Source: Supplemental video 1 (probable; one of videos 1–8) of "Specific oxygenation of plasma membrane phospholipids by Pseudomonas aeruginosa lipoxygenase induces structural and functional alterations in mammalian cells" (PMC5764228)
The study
The authors add purified recombinant lipoxygenase from the bacterium Pseudomonas aeruginosa (PA-LOX), an enzyme that oxygenates polyunsaturated fatty acids, to human red blood cells and cultured A549 human lung epithelial cells, and examine membrane lipids and cell responses.

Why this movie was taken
It belongs to a live-imaging set of pre-confluent A549 cells in an 8-well glass-bottom slide. Wells 1–4 received PBS (controls); wells 5–8 received 250 µg/ml PA-LOX. One randomly chosen spot per well was filmed. Transmitted-light DIC, 20× objective, 488 nm laser; no fluorescent marker is described, and grey levels are optical contrast. Single panel. The caption gives an initial image, then one every 5 min for the first hour and every 15 min for the next 15 h, so frame spacing is uneven. The file has 70 frames; no clock or scale bar is visible.

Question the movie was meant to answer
How do the appearance and behaviour of A549 cells compare over about 16 h with and without PA-LOX?

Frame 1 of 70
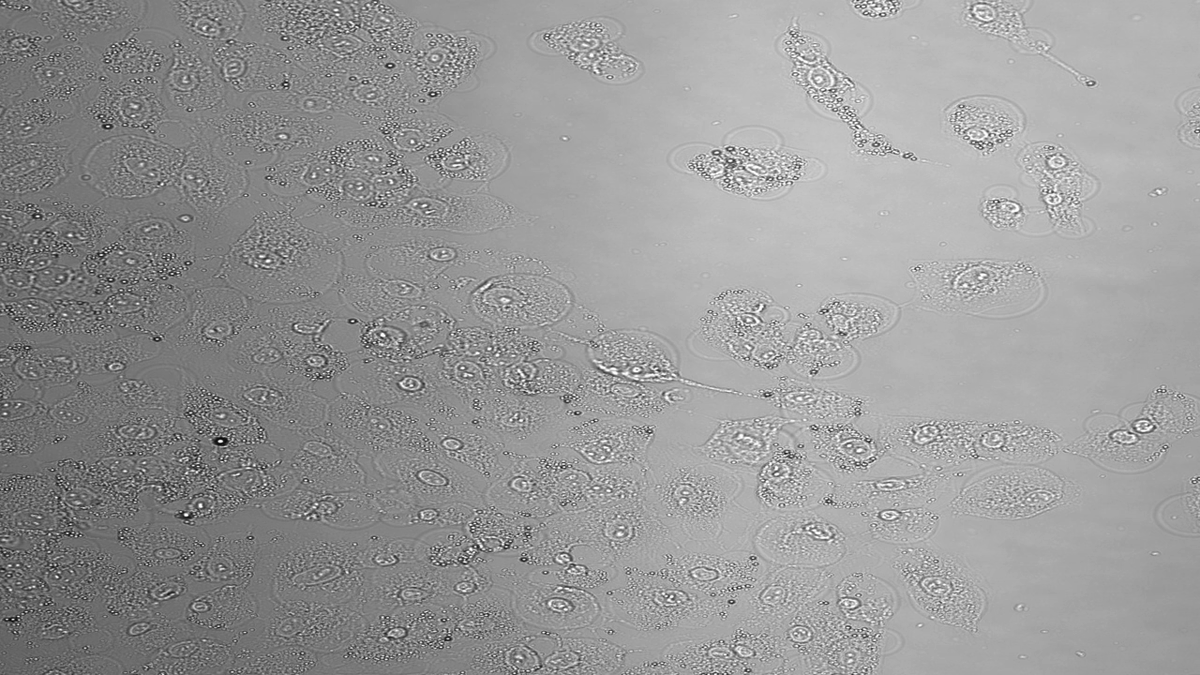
A549 cells are human lung adenocarcinoma cells that keep some features of alveolar type II cells, including lipid-rich lamellar bodies. They normally attach, spread, crawl and divide until they close into a sheet. Their plasma membrane contains polyunsaturated phospholipids. PA-LOX can oxygenate these to hydroperoxides, which could disturb membrane packing, ion balance and attachment to the cortex. The experiment asks whether that alters the cells over about 16 h; whether this well received enzyme is not certain.

The population is now attached and pre-confluent: cells crowd into a patchy layer on one side and thin out to small groups and single cells on open glass. Nuclei with distinct nucleoli sit in granular cytoplasm, whose refractile granules are probably lipid droplets, lamellar bodies and other vesicles. A few cells are drawn out into thin processes, consistent with migration or with trailing tails that have not yet released.

Many cells carry smooth, granule-free, rounded margins. These could be flat actin-driven lamellae or swollen blebs where membrane has lifted from the cortex; one small cluster bears several such domes, which makes blebbing plausible. Five companion fields from the same set begin mostly with flat, spread cells and few such domes, so these cells may already be injured. A still image cannot decide: lamellae should ruffle and advance, whereas blebs should inflate, persist or retract.

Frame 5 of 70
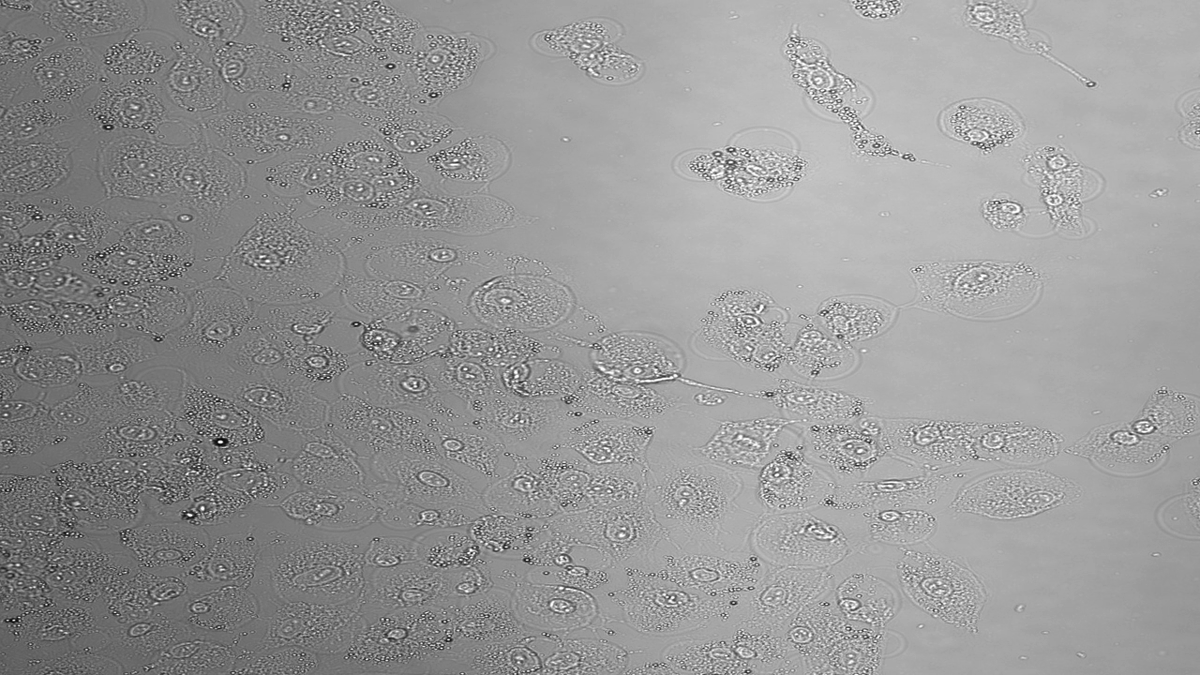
Over these first 20 minutes or so, two neighbouring cells in the dense layer suddenly join inside one outline, while the rest of the A549 cells stay attached and barely migrate. For three images each of the pair has its own rounded envelope, with a notch between them. Within the next interval the wide smooth margin of one cell collapses to an angular edge, the notch disappears, and nearly straight edges span both cells. Their two nuclei and most granules hardly move.

So abrupt a change, involving both cells at once, favours swollen membranes meeting and merging, with the joined envelope pulled taut between its remaining adhesions. Fusion of the cytoplasms is possible, but one bleb deflating and draping over its neighbour would look similar without a membrane marker.

On open glass, the cluster with several domes enlarges one and loses another around a nearly fixed granular body, which fits blebbing rather than crawling. A small granular fragment, already free, drifts beside the thin process of a rounded cell.

Most other margins persist, so this is not a population-wide response. Blebs can arise from handling, light or osmotic stress as well as lipid oxidation, so they do not show whether this well received PA-LOX.

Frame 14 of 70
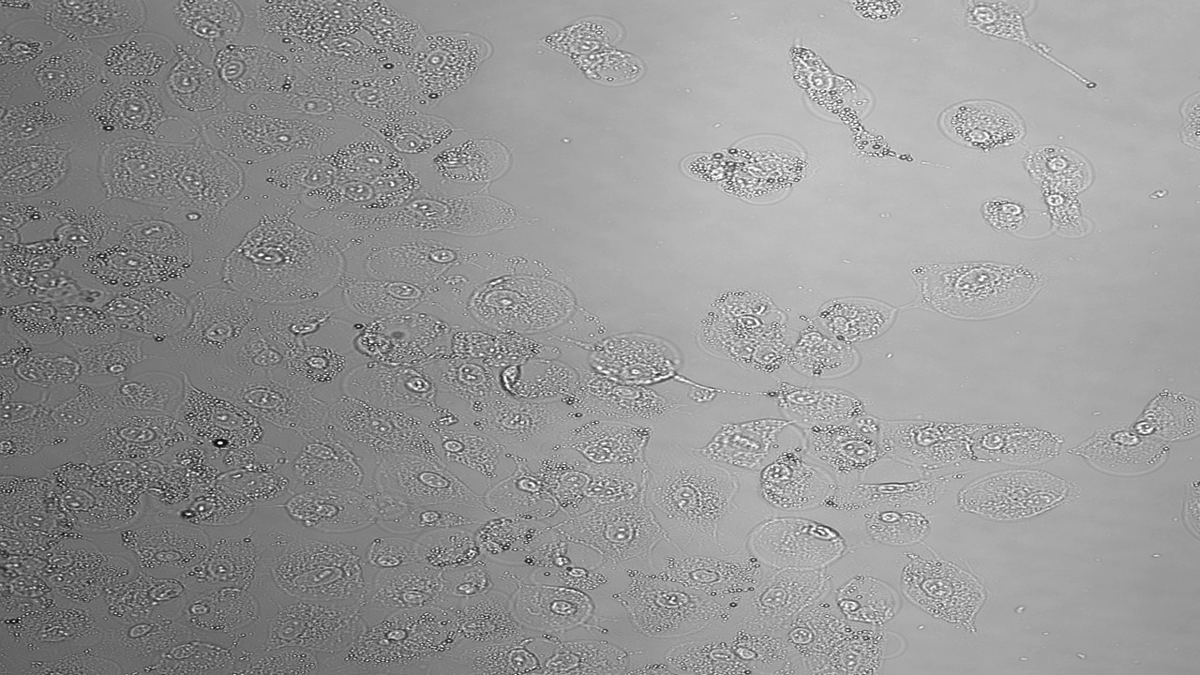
The A549 cells go from about 20 to about 65 minutes with almost no migration: nuclei hold their places, the long tail of the cell on open glass neither retracts nor advances, and no cell is seen dividing. Many smooth margins neither ruffle nor move forward, so they look less like active lamellae and more like stable blebs or swollen, fluid-filled edges.

Change is confined to individual cells. In the lower layer, one cell becomes rounder and clearer, its dense material pressed to one side, probably through water entry and swelling. A beaded fibre that linked a rounded, tethered cell to its neighbour comes loose at the neighbour's end, so that attachment has failed. The multi-domed cluster reshapes its domes.

One flat, angular cell keeps a bar-like central structure throughout. It could be a metaphase plate, but the cell has not rounded up, so a folded nucleus is as likely. Such low motility suggests stress. Companion fields filmed in the same way crawl actively over this interval, so imaging light alone is an unlikely cause.

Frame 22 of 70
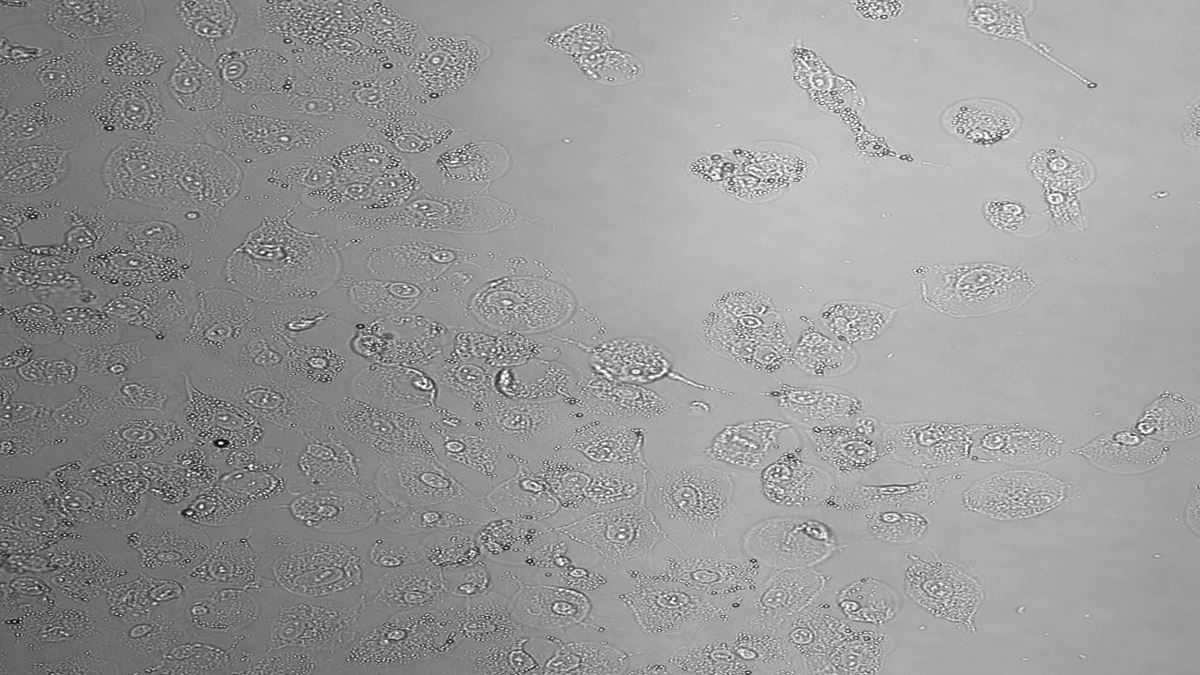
Over these two hours or so, the A549 cells pull in many of their smooth margins while their nuclei stay almost in place, so they are contracting or losing edge volume rather than crawling. On open glass, the long-tailed cell and the small pair lose much of their domes, although the multi-domed cluster still extends one. In the dense layer, cells gain concave edges and thin strands, and a gap opens in one patch, bordered by a crescent of granular cytoplasm. It could be retraction between surviving adhesions, or a clear, swollen compartment pushing cytoplasm aside.

The cell with the bar-like structure shrinks by about 7% in the first hour and smooths its outline, then stops, while the bar stays undivided. In the companion fields, dividing A549 cells round into bright spheres and cleave within about half an hour. This flat cell does neither, so a metaphase plate, if it is one, is not progressing.

The loosened beaded fibre of the rounded cell shortens back toward its body, and the loose granular fragment beside it drifts clear; the fragment is not newly shed. The clear, swollen cell does not burst; its outline tightens slightly. Stress remains plausible, but its cause is unresolved.

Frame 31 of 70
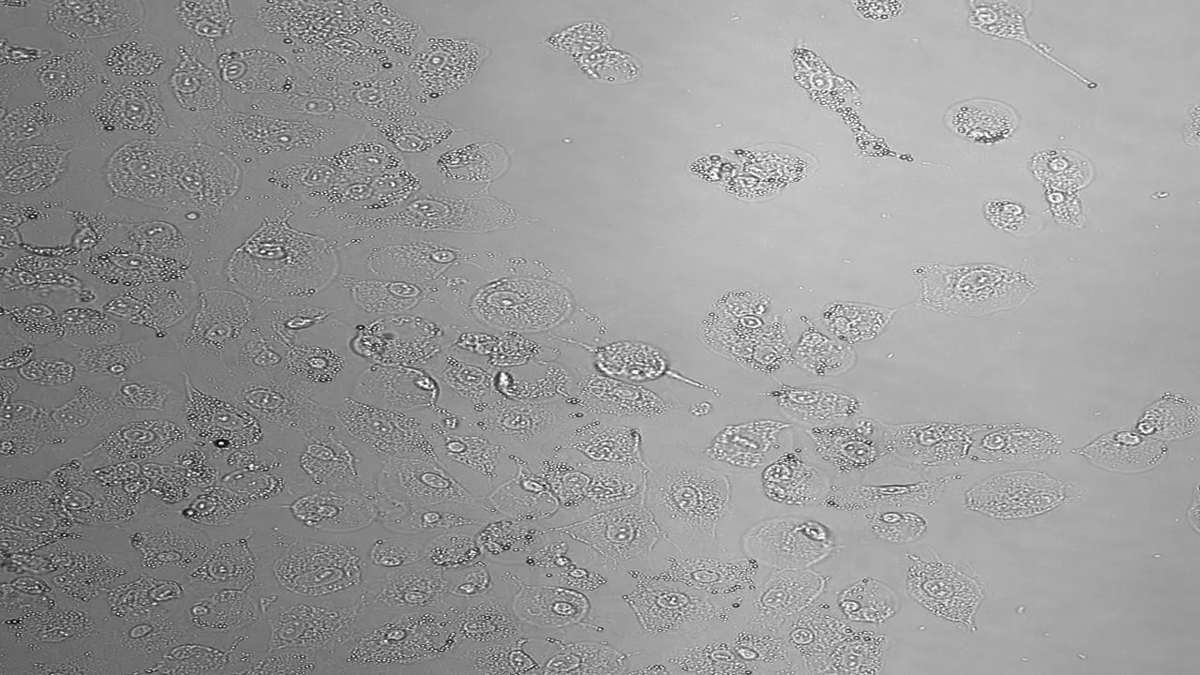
The A549 cells are now almost motionless: over roughly two more hours, nuclei, cell outlines and even many granule patterns keep their places, and no cell divides or settles onto new glass. Live A549 cells shuffle granules and remodel their edges continually, as those in the companion fields still do. Intracellular transport and actin turnover are therefore probably strongly suppressed here by energy loss or cell death. Chilling of the whole slide is unlikely if the wells were filmed together. In other cells, ATP depletion or oxidative stress disrupts the cytoskeleton and lets osmotic pressure raise blebs (PMC3513597), which would fit swollen margins on immobile cells.

The bar-like structure also stays undivided and fixed in orientation, as a general shutdown would predict whether it is a plate or a folded nucleus.

The few changes are slow. The gap in the dense layer widens and rounds, consistent with residual tension or swelling pressing its border back. The multi-domed cluster begins to part between its granular bodies. The rounded cell with thin processes loses about 6% of its area and grows more refractile, but the processes still tether it. Most cells neither burst nor detach, so there is no widespread lysis, though membrane integrity is untested and the treatment remains unidentified.

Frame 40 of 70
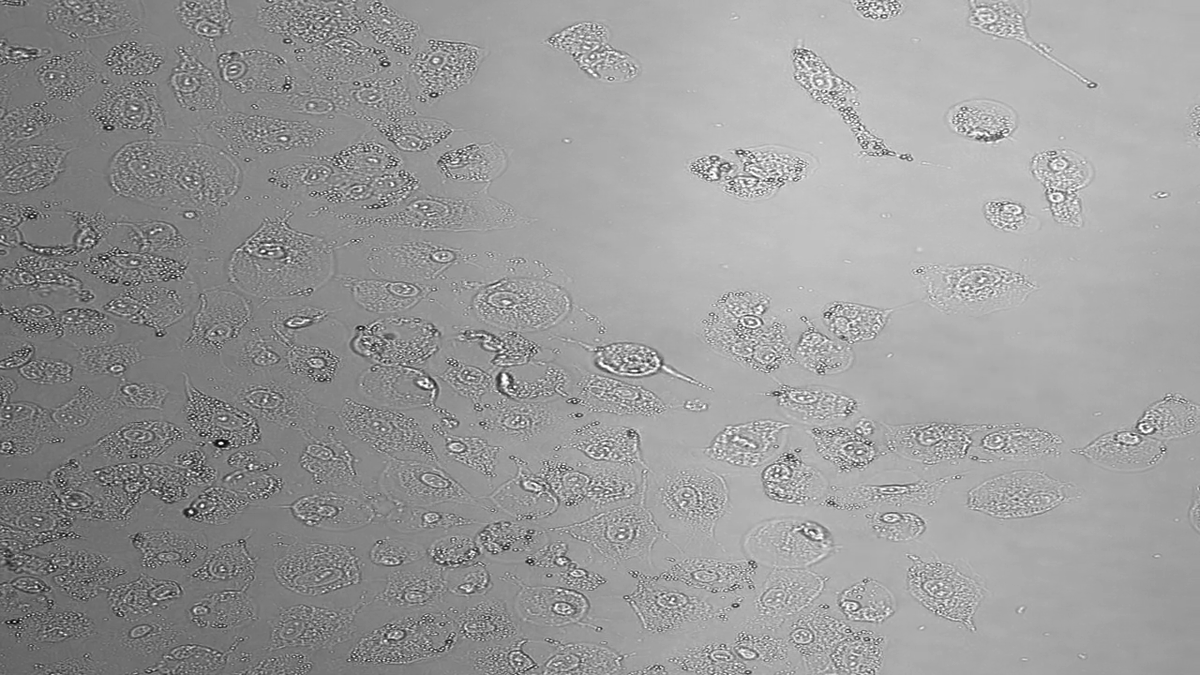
The A549 population remains arrested for about two more hours: nuclei, cell outlines and many granule clusters keep their places, and no cell divides or spreads onto free glass. The chromosome-like bar also stays undivided in the same orientation. Persistence this long makes a brief pause unlikely and favours lasting loss of cytoskeletal and metabolic activity, perhaps death with the cell remains still attached. Retained outlines and granules do not prove that the membranes are intact.

Small local changes continue. The compact cell with thin processes loses about another 5% of its area and gains a smoother, sharper edge while its processes still hold it, so it is probably losing volume or contracting against its last attachments. In the dense layer near it, a granular cell draws into a thin, curved band around a rounded clear space, mostly in the first half of the interval. This could be residual contraction, or a swollen clear compartment pressing the cytoplasm aside. The gap opened earlier stops growing, suggesting that the forces around it have come into balance. None of this identifies the treatment.

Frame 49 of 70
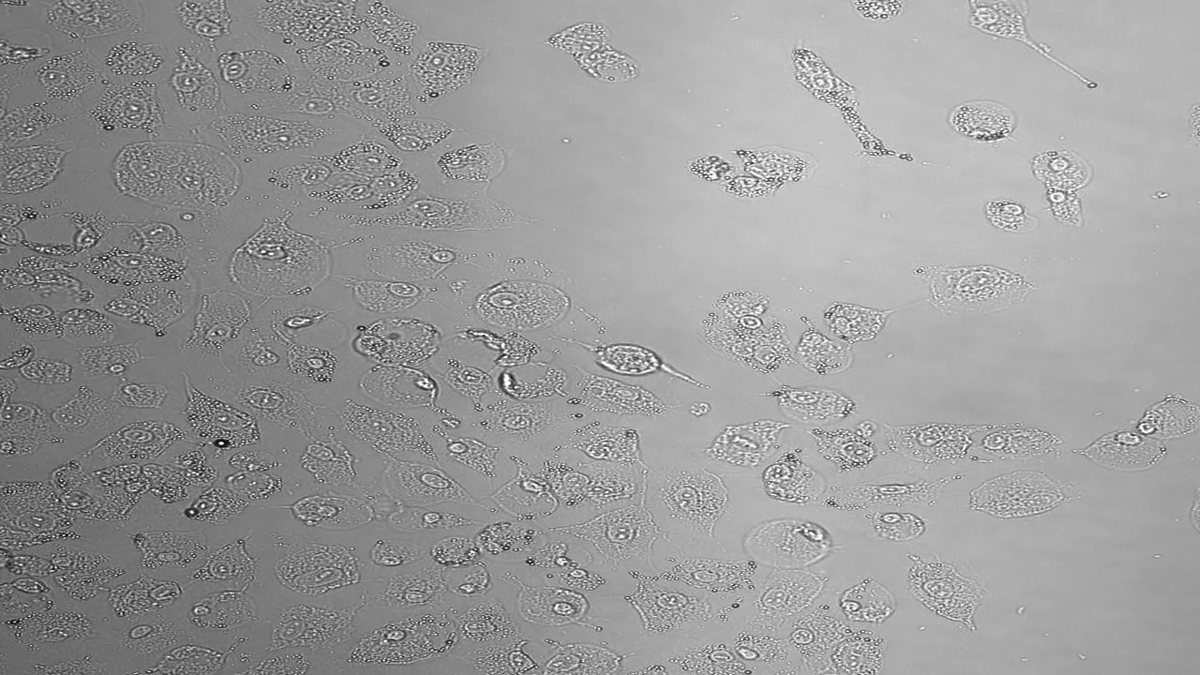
The A549 cells remain arrested for roughly two more hours, about ten hours into the recording by the stated schedule. Nuclei, granule patterns and most outlines keep their places, and no cell divides, detaches or spreads onto open glass. Even the thin strand joining two neighbouring cells at the sparse edge persists without breaking. Living cells usually pull in or release such strands, so adhesions and membrane tethers have probably stopped turning over and are held passively.

Slow mechanical change continues in a few places. The compact, tethered cell narrows by another 4% or so. The cluster that once bore several domes parts further, with clear glass now appearing between two of its granular bodies, and the gap in the dense layer starts to shrink as its crescent border eases back. Water loss, through leaky membranes or rising medium osmolarity, and passive recoil could explain this better than crawling, because the cell contents barely rearrange. The chromosome-like bar keeps its orientation, which further favours general shutdown over a spindle-specific block. Death with cell remains still attached is increasingly likely, but neither viability nor treatment can be read from this interval.

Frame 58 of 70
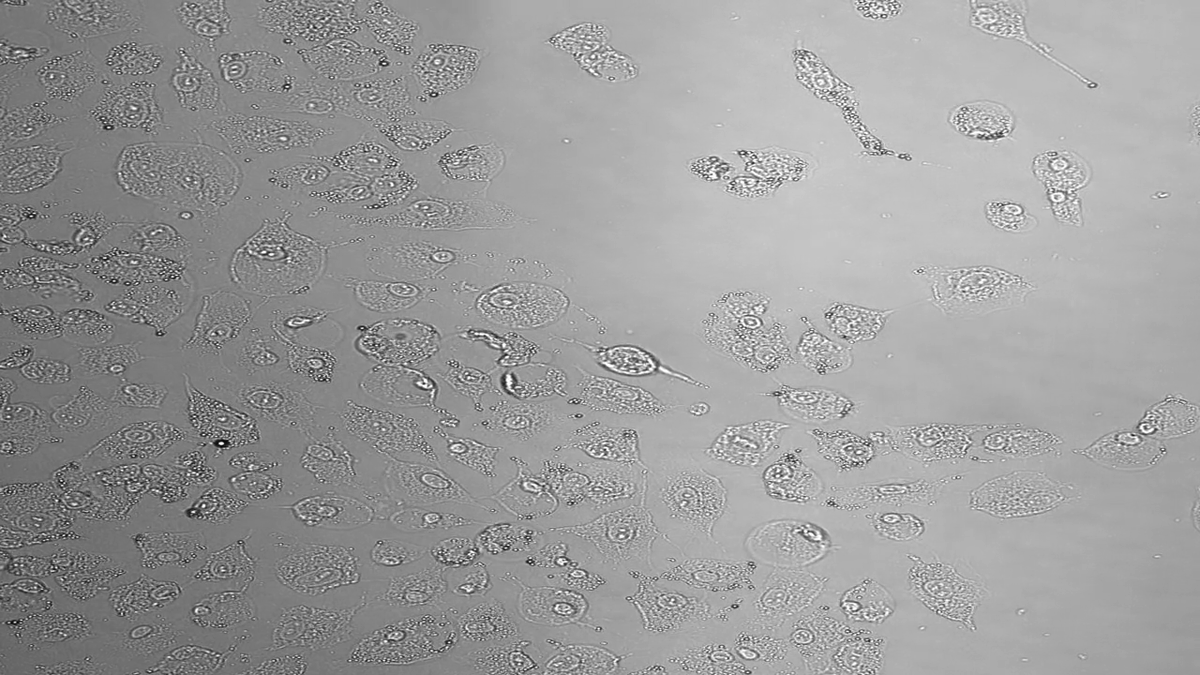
The A549 population stays arrested to about twelve hours by the stated schedule. Nuclei, granule clusters and most outlines hold their places, no cell divides or spreads, and the chromosome-like bar remains undivided.

The compact, tethered cell narrows by about another 5%, and the faint bulge beside the cell carrying the bar recedes, so the slow tightening is probably real volume loss. The contents barely move, which favours water leaving or a blister deflating over active contraction.

A few places change more. At the outer side of the dense layer, the crescent of granular cytoplasm thickens and spreads back into the clear space it borders, and its granules are rearranged. This looks like a swollen compartment slowly deflating, or stretched cytoplasm recoiling. Beside a granular cell at the sparse edge, a small loose blob tips over and flattens. The strand joining two cells there becomes abruptly fainter along its middle by the end of the interval, so this passive tether is thinning or starting to part. Late, scattered collapse fits dying or dead cells losing tension one place at a time, but without a viability marker neither death nor enzyme exposure is established.

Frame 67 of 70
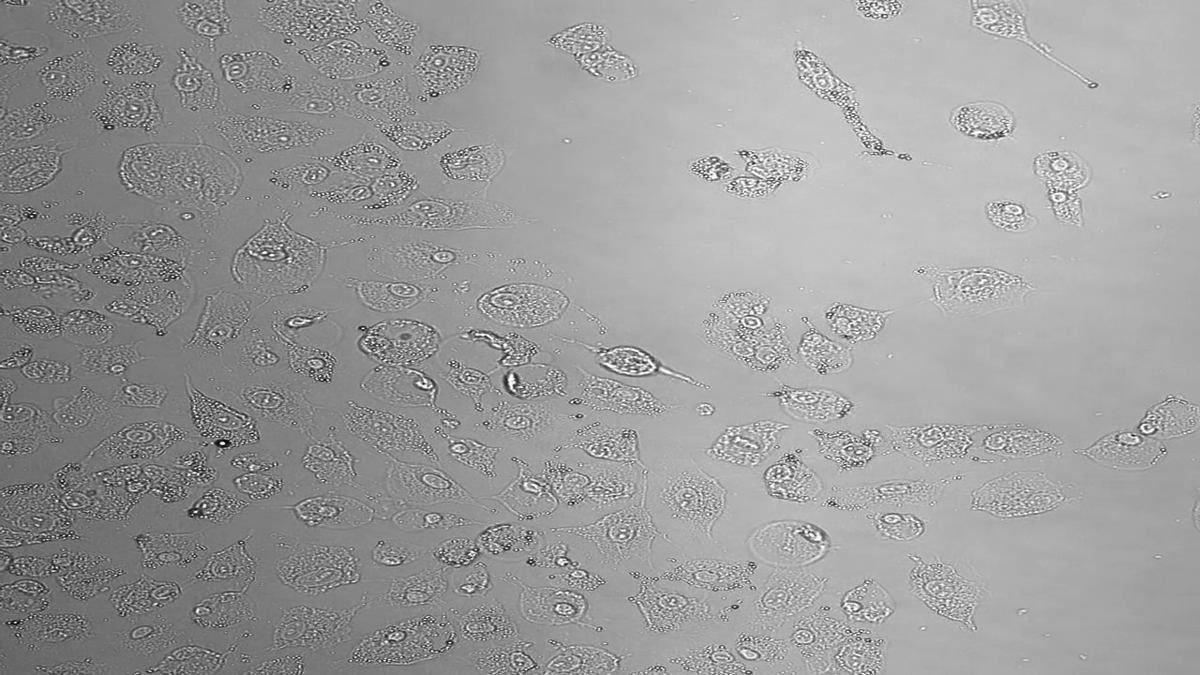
The A549 cells change little up to about 14.5 hours by the stated schedule. Nuclei, most granule clusters, the tethered compact cell and the undivided chromosome-like bar keep their form. A tiny displacement of outlines is shared by the whole field, so it is drift rather than crawling.

Two slow failures continue. The crescent of cytoplasm in the outer dense layer keeps thickening into the clear space beside it, so deflation or recoil has not finished there. The strand between two cells at the sparse edge can no longer be followed across its middle and leaves tapered stubs on both cells, so it has probably parted. Neither cell springs back, which shows how little tension is left. Other swollen, clear cells keep their domes, so their margins are mechanically stable even if the membranes leak.

A population this static is probably dead or metabolically arrested while still attached. The companion fields remain active at this stage, so loss of temperature or CO2 control across a shared slide, or routine light exposure, is an unlikely explanation. A fault confined to this well, such as its medium or handling before filming, fits better. If this is a PBS control, its state cannot be blamed on PA-LOX. Without a viability marker or confirmed well identity, the cause remains open.

